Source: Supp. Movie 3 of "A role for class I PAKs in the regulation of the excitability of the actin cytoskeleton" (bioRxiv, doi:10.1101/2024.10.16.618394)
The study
The authors block the kinase activity of class I p21-activated kinases (PAKs) in cultured mammalian cells, mainly mouse embryonic fibroblasts (MEFs), with small-molecule inhibitors or mutant PAK constructs, and examine what happens to the actin cytoskeleton and cell shape.

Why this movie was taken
It follows actin over time in live cells already treated with G5555, an ATP-competitive PAK kinase inhibitor. The cells, understood to be MEFs on fibronectin-coated glass, transiently express LifeAct, a fluorescent marker of the actin cytoskeleton (mApple-LifeAct in the text, mEmerald-LifeAct in the legend of the related figure). One grayscale channel, one panel; brighter means more LifeAct signal. The methods say that, unless stated otherwise, imaging began at least 1 hour after drug was added (10 µM), so 0 min is probably not the moment of addition. There is no untreated period or control cell identified in this movie. Whether it is widefield or TIRF is not stated. Printed clock 0 to 56 min, 172 frames, so about 20 s apart (calculated). Scale bar 10 µm.

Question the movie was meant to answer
How is actin arranged in cells treated with the PAK inhibitor, and how, if at all, do its arrangement and the cell outline change over time?

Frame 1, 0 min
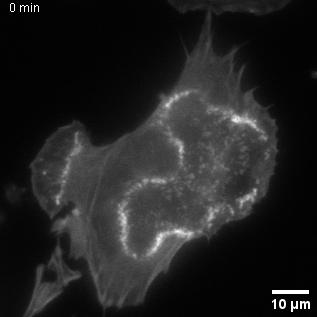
The fibroblast shapes itself with several actin networks that share one pool of monomers: Arp2/3-branched meshwork that pushes the membrane outward, and bundles that carry myosin tension between adhesions on the fibronectin. Class I PAKs sit downstream of Rac and Cdc42. In other work they act through targets such as LIM kinase, which restrains the filament-severing protein cofilin, and they also influence myosin and adhesion turnover. G5555 blocks their kinase activity, so the movie asks what actin does without that signalling.

The cell has probably been in drug for an hour or more, and its strongest LifeAct signal is not at the outer edge. Actin is concentrated in narrow, granular, curving bands several micrometres or more inside the margin, which partly enclose dimmer areas, with scattered puncta between them on one side. A separate, straighter band crosses the neck of a rounded lobe on the opposite side. Thin bundles persist in the tapered, spiky extensions, so tension-bearing actin is not entirely lost.

Such bands could be travelling waves of polymerisation, podosome-like rosettes or dorsal ruffles; the grain of puncta leans toward the first two. One frame cannot show whether they move, and without an untreated cell their cause remains open.

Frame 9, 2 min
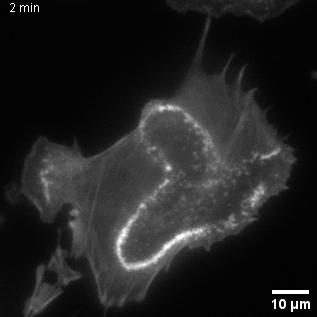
The actin bands are travelling. Over roughly two to three minutes, segments shift by about 3 to 9 µm while many thin bundles and anchored spikes stay put, so filaments are probably assembling ahead of each band and disassembling behind it rather than being hauled as one cable. The granular borders fray into puncta and re-form as sharper lines, notably around the lower loop. This supports polymerisation waves, although expanding podosome-like rosettes can also advance by turnover.

Directions differ: the lower loop's tip pushes outward, while the upper right band sweeps inward and leaves smoother, dimmer cytoplasm with straight bundles behind it.

The outline responds locally. The membrane bulges where the upper loop reaches the margin and advances at the right edge, as Arp2/3-driven pushing would predict. Meanwhile the upper extension narrows, leaving spikes that are probably retraction fibres. In the rounded lobe, the band moves toward the outer edge and weakens as the lobe reshapes.

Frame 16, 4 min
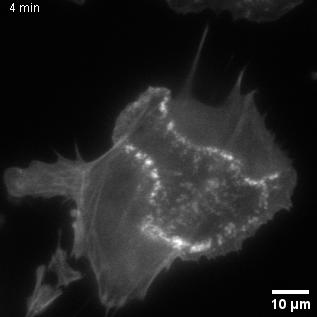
The actin fronts now look like moving boundaries between two cortical states. The lower loop has reversed: its tip, which was pushing outward, withdraws roughly 10 µm in about two minutes, and its wall breaks into granules. Smooth cytoplasm replaces the vacated area, while nearby bundles stay put. Such a retreat needs disassembly to outpace assembly on the outer side. It makes a simply expanding podosome-like rosette less likely; in other fibroblasts, circular dorsal ruffles can expand and then contract like this, so they remain a candidate.

Where the upper loop meets the margin, it opens, and the cell spreads a granular, fan-shaped lamella beyond the bundle that marked its former edge, probably through branched polymerisation against the membrane. Beside it, outside the front, the upper margin retracts by nearly 10 µm, leaving a long fibre, which suggests tension prevails there. The rounded lobe loses its band and narrows into a bundle-lined arm, though its tip moves several micrometres farther outward.

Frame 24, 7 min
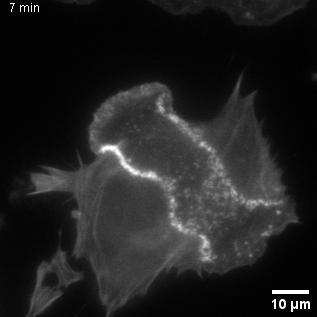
The two actin fronts now border a granular corridor that reaches the cell margin at both ends, and the cell pushes where this cortex meets the membrane. The upper left lamella advances about 7 µm and the lower right margin a few micrometres, while the smooth flanks give way: the upper margin retracts, its long fibre disappears and the left arm shortens by about 7 µm, reversing its earlier extension. Protrusive, probably Rac- and Arp2/3-rich cortex may be competing with more contractile cortex.

The left front pivots rather than simply contracting. Its lower bend straightens and withdraws about 8 µm, then its upper part moves the other way and puncta fuse into a continuous bright line, suggesting dense assembly at that boundary. The bundle crossing the lamella's base fades early, so the active cortex probably dismantles tension-bearing actin as it spreads. A closed, podosome-like rosette now fits less well; travelling cortical waves or dorsal ruffles remain possible.

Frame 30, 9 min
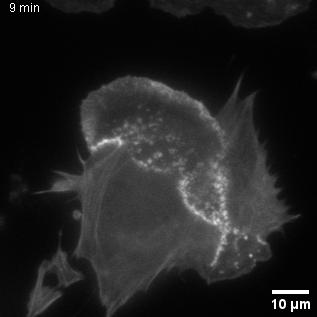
The active cortex is being redistributed: the smooth state closes in on the lower corridor while the upper lamella keeps spreading. The two lower fronts converge and nearly meet, pinching the corridor to a narrow neck. The right front's lower branch sweeps about 10 µm toward the cell's lower edge, leaving a small punctate lobe. The margin it passes retracts a few micrometres and leaves a spike, whereas the remaining lobe still pushes out slightly, which fits local competition between protrusive and contractile cortex.

Higher up, the right front moves outward and the membrane fills the notch beside the spiky extension, advancing roughly 5–8 µm, probably by branched assembly.

The bright left line holds almost still for over a minute. Puncta appear behind it first; then its middle breaks into grains within about 40 s. A scattered burst of nucleation might be drawing monomers or regulators from the line, or disassembly may simply have caught up. Nearby bundles persist, and the left arm shortens further.

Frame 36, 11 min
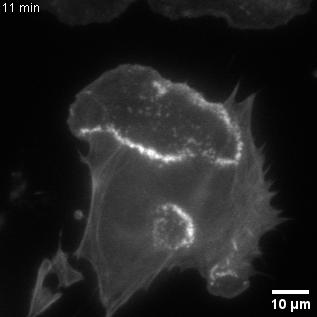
The cortex splits its active region and then forms a separate ring beside the retreating part. The pinched neck breaks within about 20 s, and the lower end of the main domain withdraws roughly 15 µm as actin is lost there. A hazy, straight streak appears in the vacated cortex, perhaps re-forming bundles. The isolated lobe narrows by several micrometres, yet still pushes out at its tip.

About a minute in, puncta appear in smooth cortex only a few micrometres from the withdrawing tip. They occupy a patch about 10–12 µm wide within one 20 s step, then sharpen into a ring with little further expansion. Its brightest wall faces the track the tip has just left, so the retreating front may have seeded it. Spontaneous nucleation with delayed inhibition, as in excitable actin waves elsewhere, is also possible, as is a podosome-like rosette.

The puncta behind the left line also condense into a longer continuous front, so they look like its precursors rather than competitors for monomers, as I suggested earlier. The main domain still pushes its left and upper margins out about 3 µm, while the left arm retracts completely.

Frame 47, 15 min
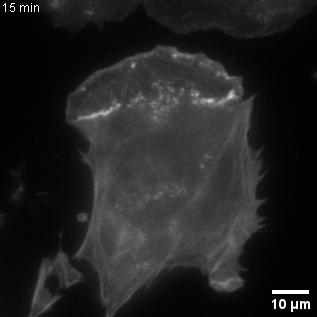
The active cortex has become a polarised cap that gains ground at the membrane and loses it behind. The upper margin pushes out roughly 5–9 µm, absorbing the upper spike. After a brief outward bulge on its left, the rear boundary fuses into one continuous front that withdraws slowly, about 5–6 µm in under three minutes. It then breaks into puncta and its centre pulls back a further 8–10 µm in about a minute.

The ring also travels: it shifts about 7–8 µm away from its bright wall, stretches and evens out. Within the last minute it closes in, its dim centre fills with puncta, and it disperses. In both structures the densest actin lies on the trailing side, so my early picture of assembly ahead of each band was too general. In Dictyostelium, circular actin waves similarly enclose a distinct membrane state (PMC2851664). Collapse of the ring and weak new puncta nearby fit excitable turnover better than a stable podosome-like rosette; contraction and collapse also occur in fibroblast dorsal ruffles (PMC5481797).

Where the active state has withdrawn, straight bundles become clearer. Spikes on the right flank shorten by several micrometres, and the small lower lobe shrinks after losing its punctate band, so contraction probably dominates there.

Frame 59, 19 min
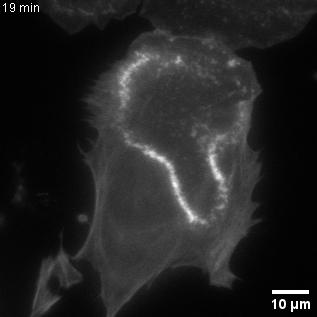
A new excitable wave starts in the quiet cortex and takes over much of the cell. Scattered puncta light up two patches within about 40 s. The lower one dies, while the other becomes a ring that grows from about 10 to over 20 µm long in just over a minute, suggesting a threshold for self-sustaining assembly. The ring's upper wall and the facing part of the cap's rear boundary then fade as they approach, leaving continuous dim cortex. Such mutual loss fits colliding fronts with shared chemistry.

The merged domain's lower tip stalls after advancing about 10 µm, but its upper left wall keeps expanding. The densest line forms first on the ring's nearly stationary right wall, so density may reflect stalling rather than the trailing side, as I proposed.

The upper and right margins push out about 4–5 µm, reaching the neighbouring cell. The left shoulder loses its front, turns fibrous and retracts several micrometres onto spikes, probably under contraction.

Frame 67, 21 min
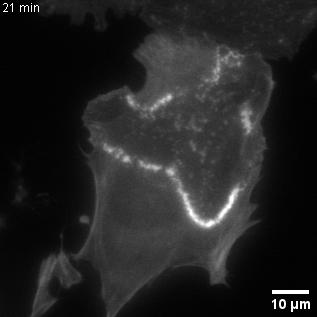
The two cortical states trade territory again, and the outline changes with them. Smooth cortex trapped outside the upper left front contracts quickly: the margin caves in by about 10 µm, mostly within the first minute. The front then opens there, and smooth, more uniformly LifeAct-rich cortex spreads roughly 20 µm along the top. Recoil of the margin probably gathers the cortex and thickens it, which could account for part of that added signal.

Just below, the active domain breaks through to the left margin and replaces its spiky fringe with a smooth-edged lamella. The right wall sweeps outward about 10 µm in under a minute, straightens, then fades in its middle; the adjacent margin advances about 3–4 µm and fills in between spikes. Both fit local branched-actin pushing.

The lower tip barely advances yet condenses into the densest continuous line, while the moving right wall stays more granular. This supports linking density to stalling. Puncta scattered inside the active domain could be fresh nucleation or remnants of fronts.

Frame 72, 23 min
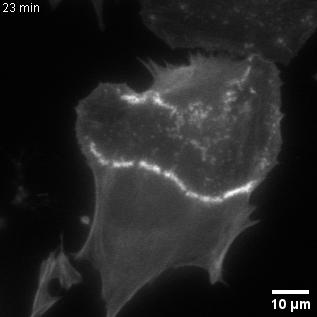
The active cortex gives up its lower salient and becomes a band spanning the cell. The tip withdraws steadily by about 7 µm while the front's right arm reaches the margin and its left end pushes out 2–3 µm. The line flattens, as in bistable chemical systems where strongly curved fronts retreat; shortage of a shared regulator could also do this. The line stays continuous and dense as it withdraws, so stalling is not required for density, as I had argued.

Above, the broken boundary first joins into a continuous line moving inward, then its middle disperses within about 40 s as puncta multiply nearby. That favours fresh nucleation for some puncta, though front fragments may contribute. The smooth cortex outside it shrinks several micrometres from the neighbouring cell, leaving spikes and clearer straight fibres, which suggests contraction.

Beside the active domain, the right margin advances about 5 µm as the old wall fades, and the left lobe spreads slightly. The lower bundles barely change.

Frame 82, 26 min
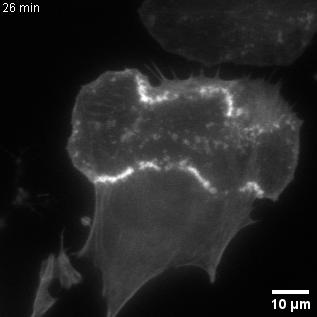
The scattered actin puncta rebuild the upper front, and the active cortex then takes back ground. Within about 20–40 s they condense into a continuous line, as expected of nucleation sites merging. The front reverses from inward to outward, advancing its middle about 7–8 µm and compressing the smooth cortex into a thin strip against the upper margin. It is still continuous for much of that advance, then fragments and re-forms.

The upper right corner goes the other way. From about 25 min its front sweeps down toward the right margin, the cortex behind becomes more uniform, and the edge shrinks from the neighbouring cell by roughly 8 µm, leaving spikes, probably through contraction. Beside active cortex, the right margin advances about 5 µm and the upper left lobe about 4 µm.

The lower front first straightens, then breaks on its right and bulges outward again by 3–4 µm. A curvature rule alone would not predict that new bulge, so local excitability or regulator supply probably matters too.

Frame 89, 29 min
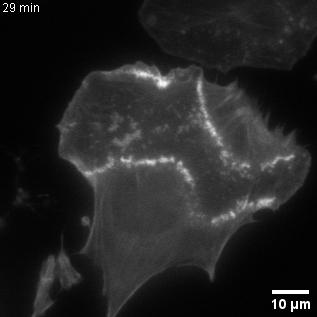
The active cortex is shifting as two fronts break and rebuild. On the upper right, smooth cortex erodes the front's corner and cuts inward. At about 27–28 min the old wall gives way to scattered puncta, which within another minute merge into a nearly straight, continuous front. That front condenses while shifting only a few micrometres, again linking density to slow movement. The smooth wedge outside it develops clear straight bundles, and its margin retracts about 7 µm onto spikes, probably because myosin tension dominates there.

Active cortex gains elsewhere. It breaks through the thin upper strip, and the margin there pushes out about 3 µm with a ruffled edge. The left and right lobes advance about 3 µm. The lower right gap fills with puncta and bulges roughly 8 µm into the cell body.

Beside this bulge, the lower front bends around a rounded, dim disc nearly 20 µm wide. The disc has kept nearly the same place since about 6 min, so it is probably the unlabelled nucleus rather than recently vacated cortex. It may hinder or shape the front.

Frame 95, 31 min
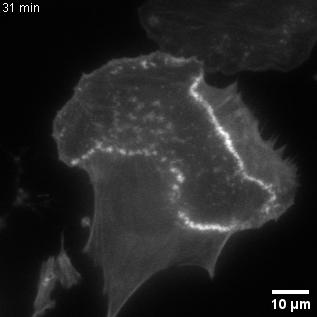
The active cortex seals itself off from the right margin while pushing at the top. On the upper right, two separate front segments join within about a minute into one condensed line. Its middle creeps outward about 3 µm, but its far end swings inward and down by roughly 10 µm. The front now curls toward the lower boundary, leaving smooth cortex around the right lobe; that edge pulls back about 5 µm onto spikes, probably under contraction.

At the upper margin, the bright line breaks into puncta as the active state reaches the edge. The membrane advances about 2–3 µm, and up to 5 µm where it fills its notch, as branched-actin pushing would predict. The lower right margin also fills a bay, by about 4 µm.

The lower left front withdraws 2–3 µm and fragments, while the bulge gains about 5 µm sideways. It reaches the rim of the rounded dim disc. The disc stays visible in the same place, as a nucleus would, although the lower loop of actin crossed much of this area at 2 min, so it is not an absolute barrier.

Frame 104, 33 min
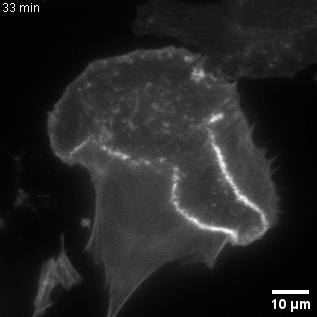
The active cortex is nearly cut in two, then rejoins and takes over the upper right corner. Early on, smooth cortex breaks through the middle of the long right front, leaving scattered puncta across a narrow waist. Over the next minute or so, new actin fills the gap: the upper front bulges outward and opens toward the margin, while the lower segment extends upward into a continuous line. The cell fills its notch beside the neighbour with punctate cortex, probably by branched-actin pushing; a compact cluster marks the old front's upper end.

The smooth right flank retracts up to about 7 µm, probably under contraction, as its front sweeps inward. The active lobe below pushes its margin out about 4–5 µm. The bulge's left wall halts along the rim of the dim disc, shifting only about 1 µm as it condenses from puncta. The disc could be holding it there if it is the nucleus, but other parts of the boundary also stall without one. The lower left front becomes continuous, then fragments, its far-left end thinning to a straight streak.

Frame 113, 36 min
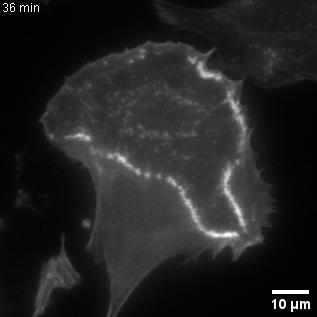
The active cortex takes the upper right flank but loses its foothold at the lower margin. The old right wall dissolves from its top downward as a new front builds up to about 10 µm farther out, near the membrane; by 36 min the two segments almost join. Beside the neighbouring cell, the compact cluster condenses into a continuous line, but the margin there stays concave between spikes and barely moves, so a dense front need not push the membrane.

The lower lobe first pushes its tip out by a few micrometres. Both walls then close in, and within the last minute a new bottom wall cuts the lobe off from the edge. The abandoned margin is spiky and the right flank shrinks slightly, probably under tension.

The lower front smooths its sharp corner, advances about 3 µm in its middle and breaks into spaced puncta, perhaps separate assembly sites. Interior puncta now surround a dim oval roughly 20 µm long. The dim disc below the lower front is still the better candidate for the nucleus, so a weak ring wave is likelier here than exclusion beneath the nucleus.

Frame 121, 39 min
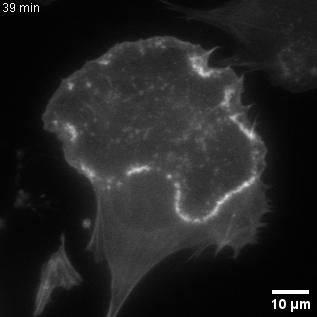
The active cortex retreats from the bottom margin while it widens sideways, so it is redistributed rather than uniformly shrinking. The two walls of the severed lobe join into one continuous U. Its tip then withdraws about 4 µm and shifts several micrometres toward the cell body, as its left wall advances about 4 µm. The right wall pivots: its lower end swings inward while its upper end sweeps outward up to 8 µm and meets the front near the flank. The adjoining margin bulges about 4 µm, as branched-actin pushing would predict. Below, the abandoned cortex develops clearer straight bundles, probably under myosin tension.

On the left, the lower front advances about 7 µm and opens onto the margin, which spreads a few micrometres. The front's middle thins into puncta; a nearly stationary segment beside it stays dense.

The puncta outlining the interior oval first close in, then disperse, and its dim centre becomes indistinct. That fits a weak, transient ring wave better than a fixed obstacle. At the upper right, the front fragments again beside spikes.

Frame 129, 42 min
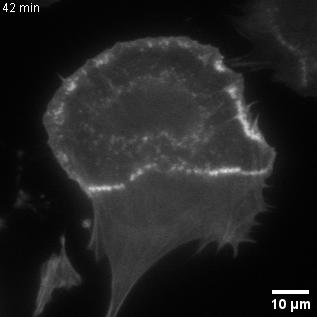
The active cortex loses its lower lobe and pulls back to an almost straight front that divides the cell. The U-shaped tip withdraws about 13 µm, breaking into puncta during its fastest stretch, then condenses once the boundary is flat and slow. This again links density to slow movement and fits curvature-driven retreat of bistable fronts, though limited regulator supply remains possible. The vacated cortex is smooth within a minute or so, while the margin below barely moves.

Above the front, the cell fills its left and upper right notches by several micrometres with punctate cortex, probably by branched-actin pushing, and becomes dome-shaped. The right front joins into one line beneath persistent spikes.

An oval ringed by puncta reappears inside, now over 20 µm long. The probable nucleus, the dim disc, still lies below the front and apart from this oval. Repeated weak waves are therefore the likelier explanation, although the return to nearly the same place hints at some fixed local cause.

The neighbouring cell forms its own curved actin line as its extension recedes, so such fronts are not unique to this cell.

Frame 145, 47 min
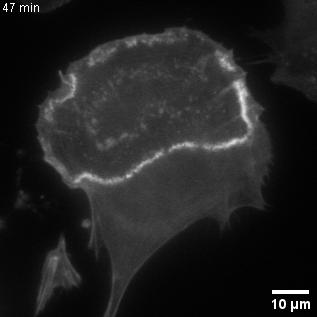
The active cortex loses its foothold on the right flank, and its lower front tilts. The middle of the front breaks into puncta as smooth cortex pushes upward, leaving a pointed lobe that seals into a U by about 45 min. The U then detaches from the margin. Over the next two minutes its tip withdraws about 6 µm while the inward notch beside it fills by about 3 µm, giving one dense line. A retreating tip and filling notch again fit curvature-driven bistable fronts, although the middle's earlier inward push does not.

The membrane outside the tip mostly holds, whereas the abandoned lower right margin retracts several micrometres onto fewer spikes, so contraction probably follows unevenly. The top advances 2–3 µm. In the last minute, smooth cortex breaks in at the left shoulder behind a new curved front.

The interior puncta stop forming a closed oval, and part of its lower boundary shifts inward. That favours weak waves over a fixed obstacle. The neighbour's actin line fades, so it was transient too.

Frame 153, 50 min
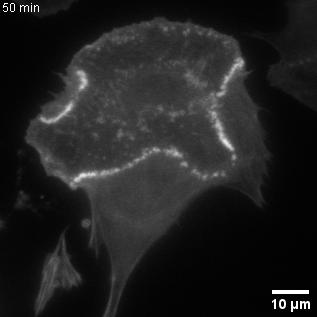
The active cortex is being invaded from both flanks while it pushes outward at the top and lower right. Its lower right corner dissolves in under a minute. Puncta then rebuild the front up to about 8 µm lower, as a bulge toward the cell's lower edge. The right wall meanwhile straightens and moves inward, and its middle buckles: smooth cortex advances about 4 µm within about 40 s, leaving a V-shaped front. Nothing about a straight wall predicts that notch, so local regulator supply or excitability must probably add to the curvature effect I favoured.

Both the notch's apex and the bulge are punctate, while the slow left part of the lower front stays dense, again linking density to slow movement.

On the left, the smooth incursion deepens a few micrometres. The top and left margins advance about 3 µm. The abandoned lower margin loses one anchoring spike and retracts up to 8–9 µm, probably under myosin tension.

Interior puncta form an open ring about 10 µm wide, then disperse, supporting weak waves.

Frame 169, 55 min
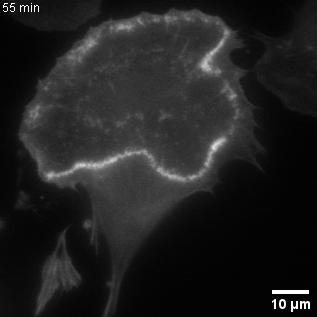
The active cortex wins back both flanks that smooth cortex had invaded. On the left, the curved front crumbles into puncta within about a minute, and by 53 min protrusive cortex meets the membrane there. The spiky notch fills by up to about 7 µm to form a smooth, rounded edge, as branched-actin pushing would predict. A broad granular band builds along the upper left margin while interior puncta thin out.

On the right, the V-shaped notch first heals into one continuous wall. The wall breaks into puncta at the same level just before 52 min, re-forms within about a minute, then opens for good at about 53 min as active cortex bursts through. A faint, punctate arc appears roughly 6 µm farther out as the dense lower segment shortens from its broken end, so this boundary is partly replaced rather than carried outward. The reversal, and the failed break before it, suggest local excitability overrides curvature. Above it, smooth cortex cuts inward, leaving a dense hook.

The lower front closes a brief gap, and its bulge widens leftward. The abandoned lower right margin retracts up to about 8 µm onto spikes, probably under myosin tension.

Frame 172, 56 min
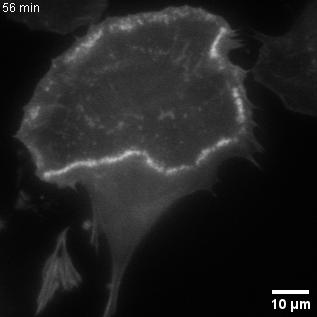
The active cortex consolidates its gain on the right flank. The faint arc of puncta condenses within about 40–60 s into a brighter, beaded line as it moves roughly 2 µm outward, close to the membrane, and the dense lower segment swings its broken end toward it. Probably neighbouring nucleation sites are merging into one front again.

Sharp bends relax on both sides: the hook's inner tip withdraws about 4 µm as its lower lip disperses and the smooth incursion shrinks, while the lower bulge pulls in about 2 µm and its right wall about 3 µm. Both fit curvature-driven bistable fronts, so curvature and local excitability probably act together. The lower left front barely moves and stays dense, while the top margin gains about 1 µm.

Over the hour, actin in this drug-treated cell repeatedly broke and rebuilt travelling fronts, and the outline usually spread beside active cortex and retracted outside it. Without an untreated control, the movie cannot show that PAK inhibition causes this.

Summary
The fibroblast's cortex behaves as if it has two interchangeable states: an active domain edged by dense actin fronts, and smoother cortex with thin, straight bundles. Puncta merge into fronts, which travel, break and re-form within minutes while many bundles stay put. This suggests local assembly and disassembly rather than cable transport. Arp2/3 probably drives the active state and myosin tension the smooth one, but neither is labelled; in Dictyostelium, actin waves separate an Arp2/3-rich inner area from a myosin-II-rich outer one (PMC2851664).

From 0 to 9 min the fronts rearranged and the active corridor pinched; by 11 min it had split, leaving an upper cap and a new ring. The ring closed in and dispersed by 15 min. Another grew and merged with the cap by 19 min, and by 23–26 min active cortex spanned the cell. A lower lobe was cut off near 36 min and withdrawn by 42 min. Both flanks were lost and regained by 55 min. At 56 min a broad, active dome, its top roughly 15 µm farther out than at 11 min, sat above a narrowing tail. A dim disc, probably the nucleus, stayed near the lower front from about 6 min.

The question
Largely answered as description. In this G5555-treated cell, actin is arranged mainly as dense, beaded fronts around domains containing scattered puncta, with thin bundles elsewhere (0, 11 and 39 min). The arrangement keeps changing without settling. The outline usually spreads beside active cortex and retracts beside smooth cortex, ending as a dome with a tapered tail (26, 39 and 56 min). The match is imperfect: near 36 min, the margin beside a dense front stayed concave and barely moved.

This movie alone cannot show that PAK inhibition causes any of this, because it has no untreated period or control and follows essentially one cell. Two companion movies supply a before period. In those cells, stress fibres and small protrusions persisted for about 19 and 24 min without such fronts. Punctate rings or waves then appeared about 4 and 9 min after G5555. That supports the drug as the trigger, though they are single cells without a mock addition. LifeAct also cannot distinguish branched from bundled actin.

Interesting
1. A ring can arise in quiet cortex (15–19 min), and facing fronts disappear when they meet (about 19 min), as colliding dorsal ruffles do in other fibroblasts (PMC4289068). This could mean excitable chemistry with a threshold. The earlier ring (9–11 min) formed beside a retreating front, which may have seeded it. Confidence is moderate; dorsal ruffles remain possible. TIRF or confocal imaging would place the fronts ventrally or dorsally; Arp2/3 inhibition and PIP3 or Rac reporters would test the mechanism.

2. Slow fronts are often dense and continuous, and fast ones punctate (21, 42 and 50 min). Filaments may accumulate where a front stalls. Confidence is low to moderate. Over the whole movie the brightest fifth of front moved only a little less per 20 s than the dimmest (median 0.3 versus 0.4 µm), though it rarely made large jumps, and a withdrawing front stayed dense at 23 min. The same comparison in many cells, with an Arp2/3 marker and photobleaching, would test this.

3. Sharp tips often withdraw and notches fill (23, 42 and 47 min), yet new bulges and notches also form (26 and 50 min). Curvature and local excitability may act together. Confidence is moderate. Tracking front curvature and speed, and triggering Rac locally with light, could separate them.

